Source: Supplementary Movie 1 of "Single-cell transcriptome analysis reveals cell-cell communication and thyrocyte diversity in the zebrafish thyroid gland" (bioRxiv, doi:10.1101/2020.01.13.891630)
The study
The authors profile single cells of the zebrafish thyroid gland and ask whether its hormone-producing cells (thyrocytes) are all alike. As a tool, they use CRISPR/Cas9 to insert T2A-mKO2 at the 3' end of the endogenous pax2a gene. pax2a encodes a transcription factor already known to be needed for thyroid follicle development.

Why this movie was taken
It is part of the description of the new knock-in line in living embryos. One pax2a-mKO2; Tg(tg:nls-EGFP) embryo is filmed by confocal time-lapse from 36 to 55 hours post-fertilization (hpf); no other treatment is stated. Red is mKO2, the reporter of pax2a expression; green is nuclear EGFP driven by the thyroglobulin (tg) promoter, a thyrocyte marker; overlap appears yellow. The grey image appears to be transmitted light. Single panel, side view of the front of the embryo, head to the left. No clock or scale bar is visible in the frames supplied; frame interval and scale are not stated. Many frames in the file are repeats.

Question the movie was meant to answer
Where is each reporter seen in the embryo, and how do the two signals relate to each other over this period?

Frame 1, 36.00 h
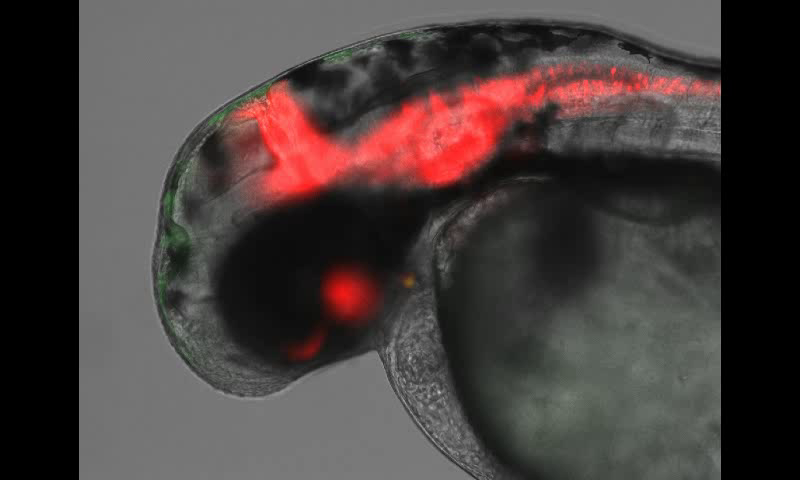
The embryo is building its thyroid, a small endodermal gland that buds from the pharyngeal floor near the cardiac outflow tract. Pax2a helps its precursors survive and form follicles; thyroglobulin, the protein scaffold for thyroid hormone, marks their differentiation. Thyrocytes are only one user of Pax2a, which also patterns brain, ear and eye. In the knock-in, T2A releases mKO2 as a separate protein from the pax2a transcript, so its signal reports pax2a activity but, being a stable fluorophore, can outlast transcription. The movie asks whether cells that activate tg also carry the pax2a reporter, and how the two change together.

At 36 h most pax2a domains are already established: mKO2 fills the midbrain–hindbrain boundary, the otic vesicle region and hindbrain, and continues into scattered spinal cord cells, probably interneurons. In the eye, a round patch and a ventral streak fit the optic nerve head or stalk and the choroid fissure. Between the eye and yolk, just above the heart region, one tiny spot carries both mKO2 and nuclear EGFP, so the thyroid primordium has begun differentiating, with few cells evident. The faint EGFP-channel signal along the head surface is probably skin or pigment autofluorescence, not thyroid tissue.

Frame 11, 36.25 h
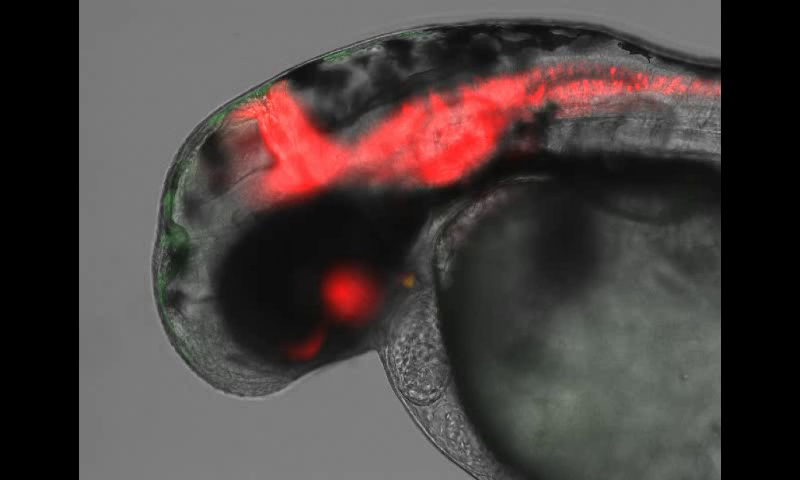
The heart is pumping while both reporters hold steady. In the pericardial space between head and yolk, a rounded chamber packed with granular cells, probably circulating primitive red blood cells, now has a distinct edge that was hard to make out before. This is most likely the same beating heart caught fuller or in another phase. At this age zebrafish hearts beat about two or more times per second, so images taken minutes apart sample unrelated points in the cycle, and the change should not be read as growth.

The double-labelled thyroid spot keeps its place just above this chamber, which strengthens its assignment to the primordium beside the cardiac outflow. In zebrafish, tissue and vessels of the outflow region help position the thyroid. Neither its mKO2 nor its EGFP changes appreciably, and the brain, ear and eye domains are also stable, as expected when reporter protein builds up over hours.

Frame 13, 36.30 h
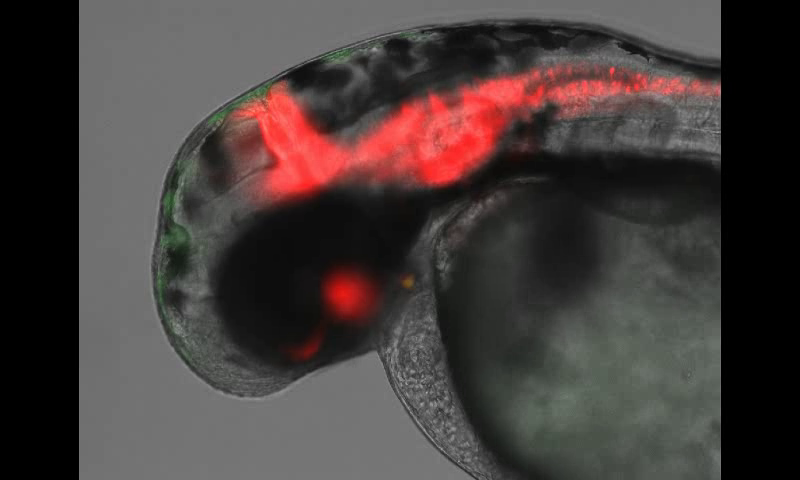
The heart has moved to another point in its cycle while the thyroid and the other pax2a domains hold steady. The rounded edge of the chamber has gone again and granular texture fills the space between head and yolk. A change that reverses within minutes supports the earlier reading of a beating heart rather than growth.

The thyroid primordium remains one small double-labelled spot beside the outflow region, with no clear gain in either reporter. At its eye-facing side, mKO2 reaches slightly past the EGFP, as it did in the previous frame. Because T2A leaves mKO2 free in the cell while EGFP is confined to nuclei, this fringe could simply be thyrocyte cytoplasm. It could also be a precursor that expresses pax2a but has not yet built up tg-driven EGFP, and these frames cannot separate the two.

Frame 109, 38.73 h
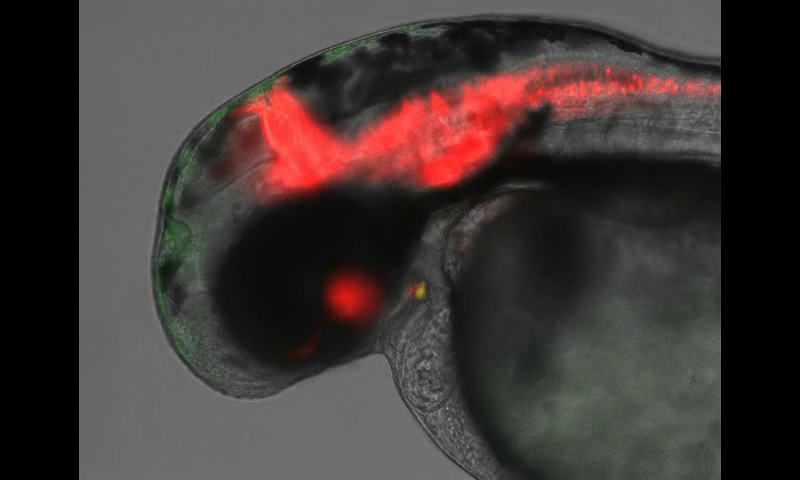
The thyroid primordium becomes much easier to see, mostly in one abrupt step rather than by slow accumulation. The double-labelled spot stays dim until about 37.5 h. Then, between two successive images roughly nine minutes apart, EGFP nearly doubles and mKO2 rises by half as the spot shifts away from the eye; by 38 h EGFP is over twice and mKO2 nearly twice its earlier level. Stable proteins cannot build up that fast, so the cells have probably come out from behind the pigmented eye, or into focus. EGFP gains a little more than mKO2, as expected if tg activity is rising, but eye melanin blocks shorter wavelengths more strongly, so unshading alone could shift the balance. Afterwards both reporters climb only gradually, and the spot is carried toward the heart as the gap between eye and yolk widens.

At the eye-facing side, mKO2 with little EGFP now forms a small distinct patch. This makes a pax2a-expressing cell that has not yet built up EGFP more plausible, although cytoplasm remains possible.

The ventral eye streak loses about half its brightness. Its position fits the choroid fissure, whose lips come together at about 36–44 h (PMC7311462), but mKO2 is stable, so thickening eye pigment or a focus shift is at least as likely as falling pax2a activity. Brain and spinal cord domains persist.

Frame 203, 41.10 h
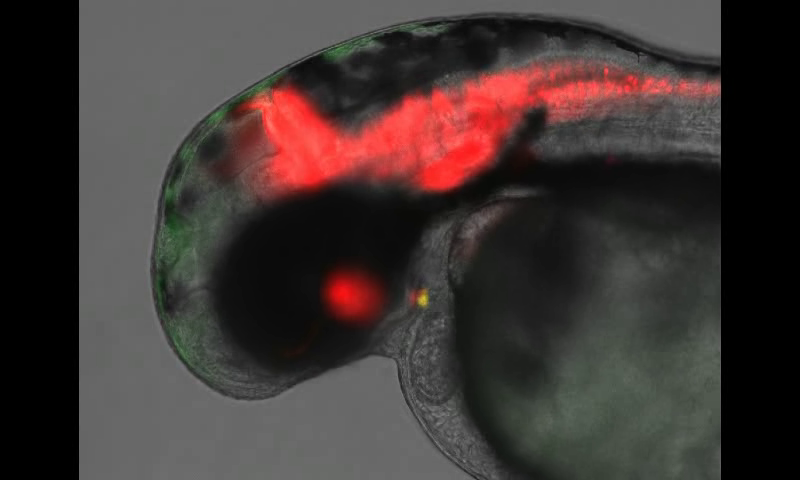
The thyroid primordium keeps building both reporters while staying very small, as expected if its few cells are still accumulating differentiation products. This rise is gradual, unlike the earlier jump: since 38.7 h, EGFP in the double-labelled core has grown by about three quarters and mKO2 by about half, and the core has become larger and rounder. It stays yellow, so mKO2 persists alongside the rising tg-driven EGFP, although stable mKO2 protein cannot prove that pax2a is still being transcribed. The core also settles toward the heart, probably carried by growth of the surrounding pharyngeal and outflow tissue.

The mKO2 patch on its eye-facing side persists throughout at about the same brightness with little EGFP. Lasting this long on one side favours a separate pax2a-expressing cell or group over a cytoplasmic rim, but whether it will later activate tg, or is not thyroid at all, remains open.

The ventral eye streak has nearly vanished. Losing a stable reporter this completely within about five hours fits pigment masking better than falling pax2a activity alone. From about 40.7 h a faint mKO2 point appears beneath the anterior trunk, just above the yolk, possibly pronephros, where pax2a marks the neck segment (PMC4254692). Brain and ear domains hold steady.

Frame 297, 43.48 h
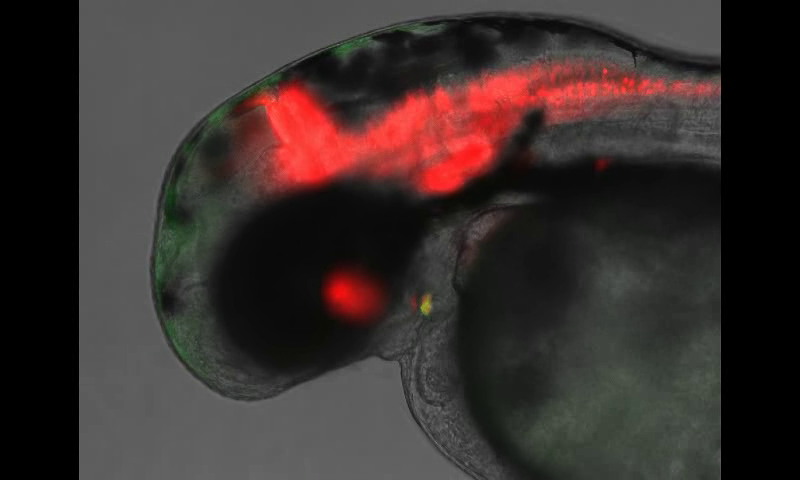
The thyroid primordium stays double-positive, but its reporters now part ways: peak mKO2 in the core falls by about a quarter while total EGFP barely changes, so the balance tips further toward EGFP. Thyrocytes may be lowering pax2a activity as tg activity continues, with mKO2 diluted or turned over, although bleaching or a change in depth could also lower mKO2. The core lengthens along the dorsoventral axis and EGFP is relatively strongest ventrally, as expected if individual thyrocytes differ in how much of each reporter they contain, though nuclear EGFP against cell-wide mKO2 could look similar. It continues to settle toward the heart. The mKO2 patch on its eye-facing side also dims by about a quarter and begins to stand apart, without visibly gaining EGFP, so nothing yet shows it converting into tg-expressing cells.

Ventral to the thyroid, tissue between eye and heart starts to swell outward, probably the mandibular arch beginning to form the lower jaw.

The mKO2 point beneath the anterior trunk brightens until about 43 h and shifts slightly headward. Its position supports pronephros, whose epithelium migrates collectively toward its anterior end from about 29 h (PMC3399848), but tissue coming into focus could also contribute.

The otic domain stands out more clearly as mKO2 dims between it and the hindbrain, probably through tissue reshaping. The ventral eye streak is no longer discernible.

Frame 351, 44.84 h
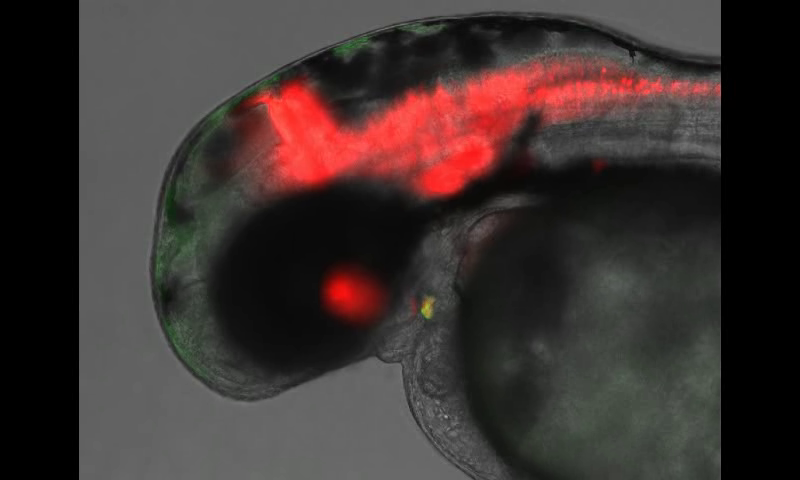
The thyroid primordium is in a quiet phase, with its few cells keeping both reporters and showing no obvious gain in number. The double-positive core remains small and slightly uneven, with EGFP still strong relative to mKO2. It drifts only a little further toward the heart, probably carried by the surrounding pharyngeal tissue. Continued overlap shows that the tg-active cells still contain mKO2, though a stable reporter would persist for hours even if pax2a transcription fell.

Just ventral to it, the swelling between eye and heart now protrudes as a rounded bulge, the presumed lower jaw growing out from the mandibular arch. Thyroid and jaw are therefore being repositioned together.

The mKO2 patch on the eye-facing side narrows to a fainter sliver, still distinct from the core and without clear EGFP. Its slow loss gives no sign of tg activation. Falling pax2a activity or movement out of focus could explain it.

The presumed pronephric point loses about a quarter of its brightness, so focus may have contributed to its earlier rise. Brain, ear and eye domains hold steady.

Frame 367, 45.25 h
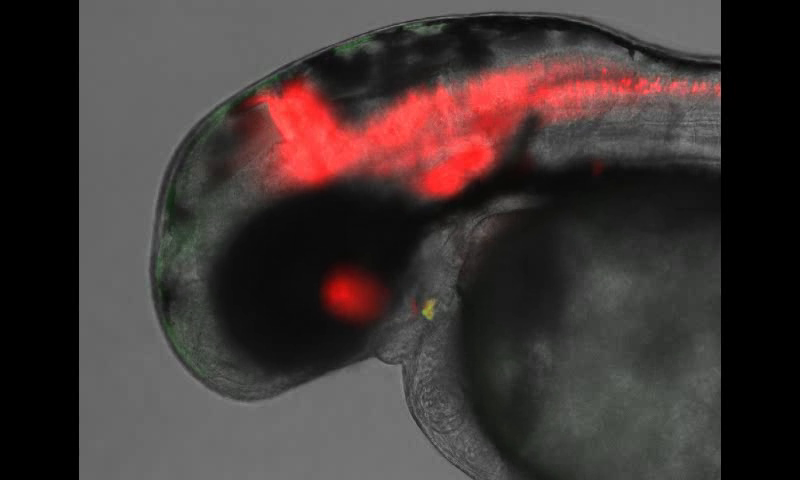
The thyroid primordium stays in its quiet phase. Its few double-positive cells hold position beside the outflow region, and the core's slightly lobed outline varies no more than it did between recent time points, so there is no evidence of division or of new cells joining. Both reporters in the core look about a fifth duller, but the eye domain, the presumed pronephric point and the faint EGFP-channel signal over the head and yolk dim as well, which points to an imaging change rather than thyrocytes reducing tg or pax2a activity.

The mKO2 sliver on the eye-facing side dims no more than the core and is still separated from it by a narrow dark gap. Its persistence favours a separate pax2a-expressing cell or group, still without clear EGFP.

Brain and ear domains are steady, as expected for a stable reporter over less than half an hour.

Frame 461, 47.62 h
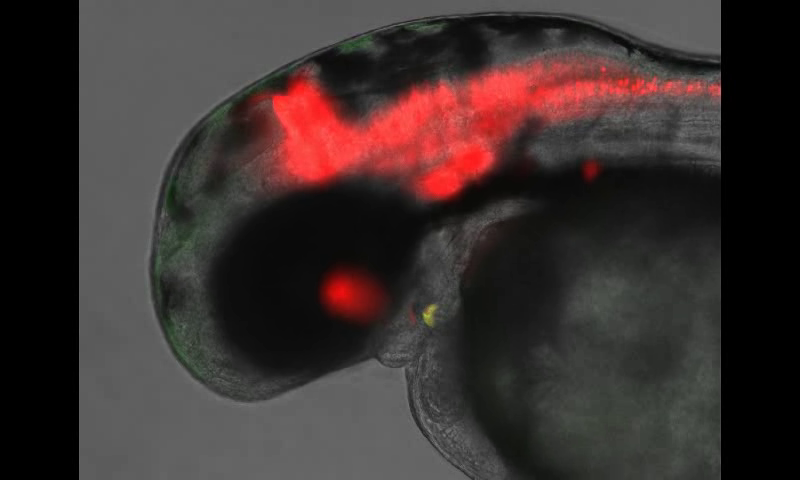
The thyroid primordium is reshaping its small group of cells. The double-positive core, compact and lobed at 45.25 h, has opened into a crescent hollowed on its yolk-facing side, and it has settled a little further toward the heart. The thyrocytes may be bending around a neighbouring vessel or beginning to arrange as an epithelium, but no lumen is resolved, and a shift in focal depth could also alter the outline. Across the core as a whole, the two reporters now appear about equally strong. The eye-facing mKO2 sliver keeps its brightness without clear EGFP and shifts ventrally, slightly away from the core, as the presumed lower jaw beneath it enlarges.

The presumed pronephric cells brighten again, more than doubling in mKO2 signal mostly between about 45.3 and 46.2 h and drifting headward. Brain and eye do not brighten to match, so the rise is local; the drift fits pronephric migration, though a gain this quick suggests that movement into focus contributes.

The otic domain gradually pinches into two lobes, possibly because pax2a-expressing sensory patches are separating as the ear grows.

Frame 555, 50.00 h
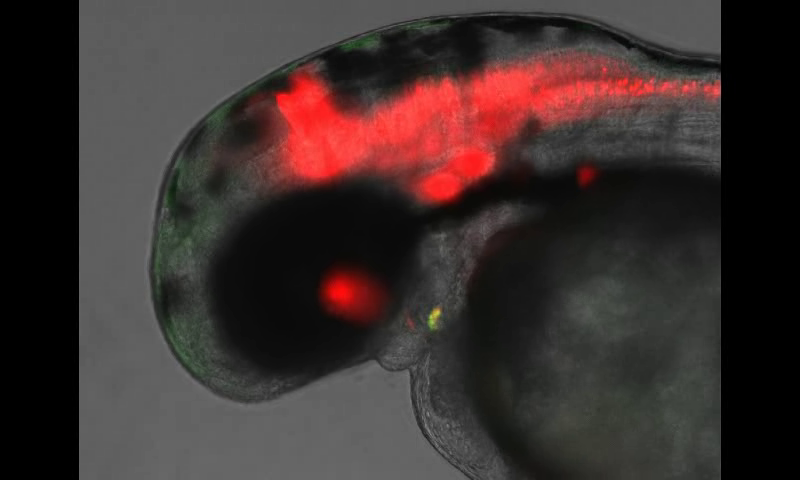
The thyroid primordium becomes more visibly mixed while still settling toward the heart. Its crescent gradually narrows into a small upright strand in which EGFP dominates toward the ventral end and mKO2 is stronger dorsally: mKO2 recovers in the dorsal part while the ventral part keeps shifting toward EGFP. Thyrocytes probably differ in their tg-to-pax2a reporter balance, though nuclear versus cell-wide labelling and cell overlap in depth could also produce this. The hollow has largely closed, which weakens the earlier suggestion of epithelial arrangement around a space.

The gap between this core and the faint eye-facing mKO2 sliver widens by about two fifths. The sliver travels ventrally and slightly headward with the growing jaw bulge, while the core moves the other way along the body axis. Thyrocyte cytoplasm would move with its nuclei, so this favours a separate pax2a-expressing cell or group, still without clear EGFP and possibly belonging to jaw or mouth-floor tissue.

The otic domain continues to resolve into two rounded patches with a clearer cleft. They are probably the developing anterior and posterior maculae, where pax2a is known to act in hair cells. The presumed pronephric cells creep slightly headward and brighten a little further, while midbrain–hindbrain and eye domains persist.

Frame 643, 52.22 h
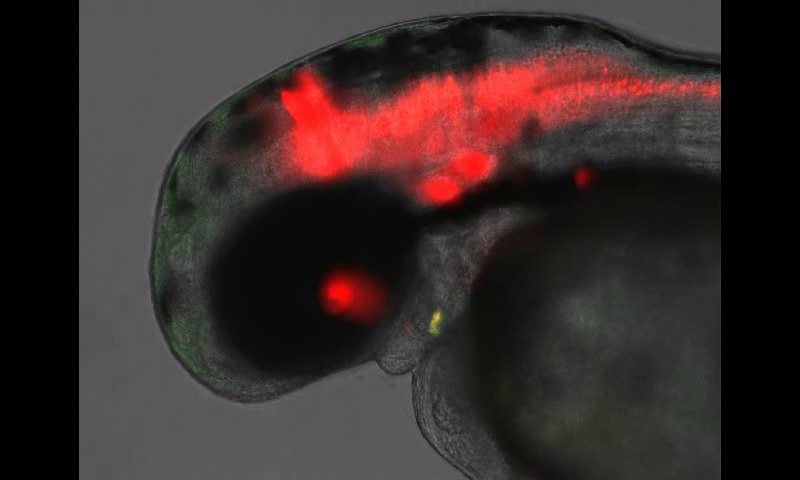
The thyroid primordium stays a small strand of double-positive cells that keeps its dorsoventral contrast. EGFP still leads at the ventral end and mKO2 dorsally; the difference softens only slightly, by no more than cell overlap or focus would explain. Lasting over two hours, the contrast looks more like a real difference between thyrocytes, although nuclear against cell-wide labelling is not excluded. The core settles slightly further toward the heart without visibly gaining cells.

The eye-facing mKO2 sliver holds its brightness until about 50.5 h and then loses more than half of its signal, with no EGFP evident in it. It keeps moving away from the core, riding with the enlarging jaw bulge. Falling pax2a activity, or the cells leaving focus as the jaw grows, could explain the fading.

Within the eye domain, a small dark notch opens at the ventral edge of the bright part, possibly where pax2a-expressing cells surround the optic nerve exit. The midbrain–hindbrain domain narrows a little, presumably as the tissue folds, and the cleft between the two otic patches deepens. The presumed pronephric cells edge headward.

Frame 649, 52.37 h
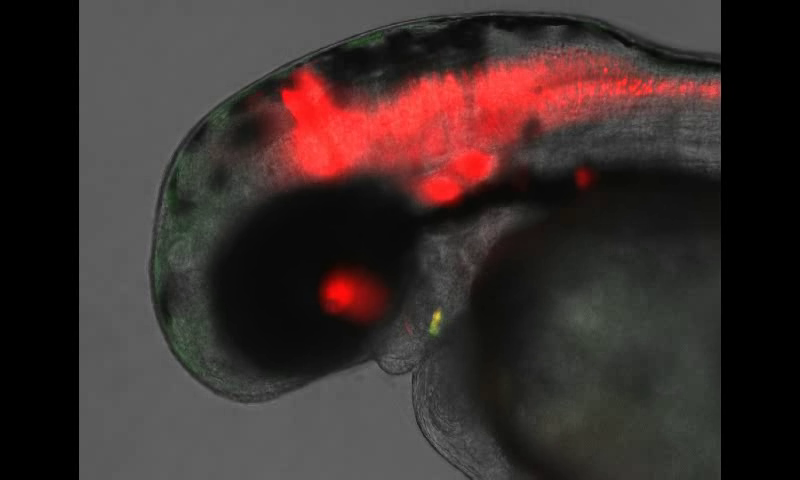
The thyroid primordium holds steady, as expected over less than ten minutes, when stable reporters can barely accumulate or decay. Its double-positive strand keeps its place beside the outflow region, with the same length and width, and with EGFP leading at the ventral end and mKO2 relatively stronger dorsally. Small shifts in this balance are no larger than those between any two neighbouring images, so they say nothing about tg or pax2a transcription. The eye-facing mKO2 sliver remains separate and faint, without clear EGFP.

In the pericardial region, coarse granular texture gives way to smoother, curved contours, probably the beating heart caught at another phase with its blood cells redistributed. The brain, otic, eye and presumed pronephric domains are unchanged.

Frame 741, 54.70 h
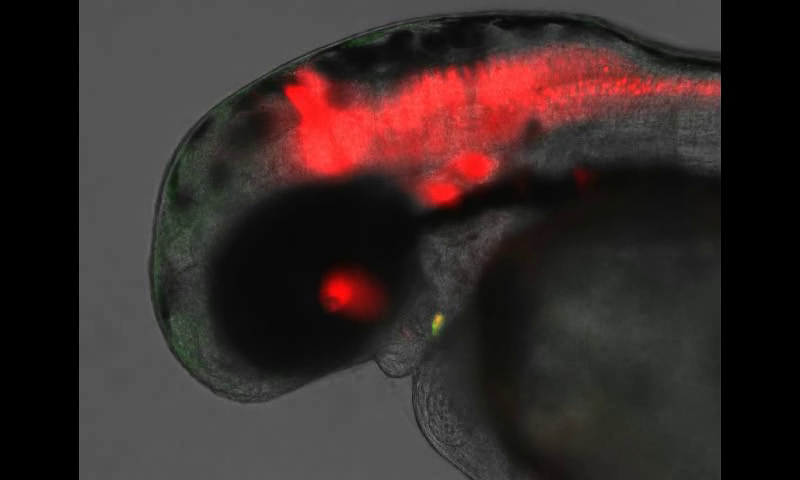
The thyroid primordium condenses and ends the period as a small double-positive group. Its strand shortens by about a fifth into a compact oval beside the outflow region, with mKO2 stronger dorsally and EGFP ventrally. The dorsal end gains a little more mKO2, so the contrast does not fade. That uneven pattern has now lasted about seven hours through several changes of shape, so the thyrocytes may really differ in reporter balance, although nuclear versus cell-wide labelling could still produce it. No lumen or clear gain in cells is visible. The eye-facing mKO2 sliver, now far from the core above the jaw bulge, halves again and is only a trace, without gaining EGFP, so there is no sign that it became tg-expressing thyroid.

The presumed pronephric cells lose nearly half their mKO2 signal from about 52.5 h and nearly stop moving headward. For a stable reporter, a loss this fast makes masking by nearby pigment or loss of focus likelier than falling pax2a activity.

Ventral hindbrain mKO2 becomes patchier, while the midbrain–hindbrain boundary and both otic patches stay bright. The dark notch in the eye domain grows sharper, with a thin mKO2 rim.

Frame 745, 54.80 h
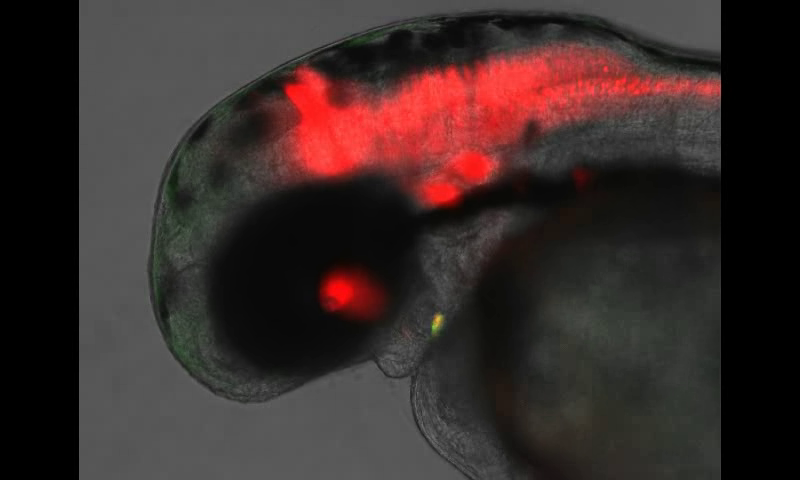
The thyroid primordium holds steady, as expected over a few minutes, when neither stable reporter can build up or decay appreciably. Its compact double-positive group stays beside the outflow region, with mKO2 stronger dorsally and EGFP ventrally. The faint eye-facing mKO2 trace is still just discernible and has no clear EGFP. The brain, otic, eye and presumed pronephric domains are also essentially unchanged. Only the heart region differs: granular texture gives way to smoother streaks and the pericardial outline shifts slightly, which fits another phase of the beat with blood cells redistributed.

Across the whole period, the clear tg-driven EGFP lies within one small thyroid group that also carries mKO2, whereas most pax2a reporter domains lack it. Pax2a activity therefore accompanies tg expression here but is not sufficient for it. mKO2 persistence cannot show that pax2a is still being transcribed, and no follicle lumen is resolved.

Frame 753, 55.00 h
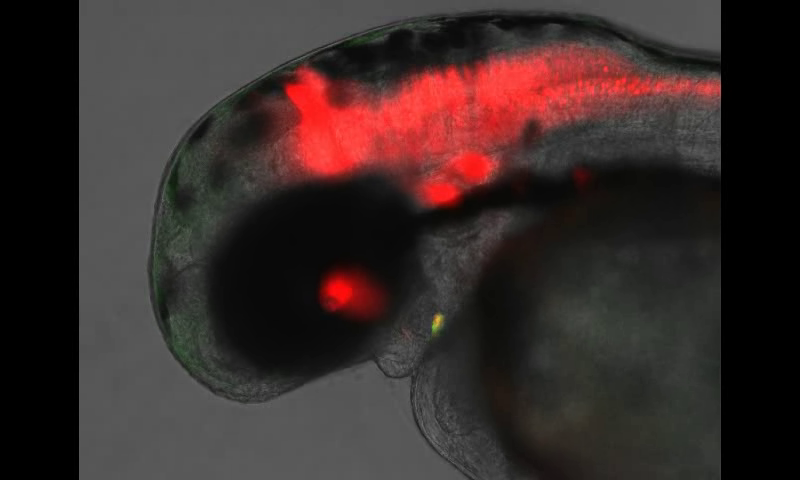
The thyroid primordium reaches 55 h essentially unchanged, as expected over about twelve minutes, which is too short for transcription to alter a stable reporter visibly. Its small double-positive group stays beside the outflow region as a slightly rounder oval, with mKO2 strongest dorsally and toward the middle and EGFP prominent at the ventral end and edges. A slight shift in how a few thyrocytes overlap in depth would explain this, so it is not evidence for a lumen or new cells. The faint eye-facing mKO2 trace still shows no clear EGFP.

The hindbrain and midbrain–hindbrain boundary look a little paler, but tissue texture shows through their mKO2 more strongly, so a small focus or transmitted-light change is likelier than a fall in pax2a activity. The otic, eye and presumed pronephric domains hold steady. Fine contours in the pericardial region shift again, probably because the beating heart is sampled at another phase.

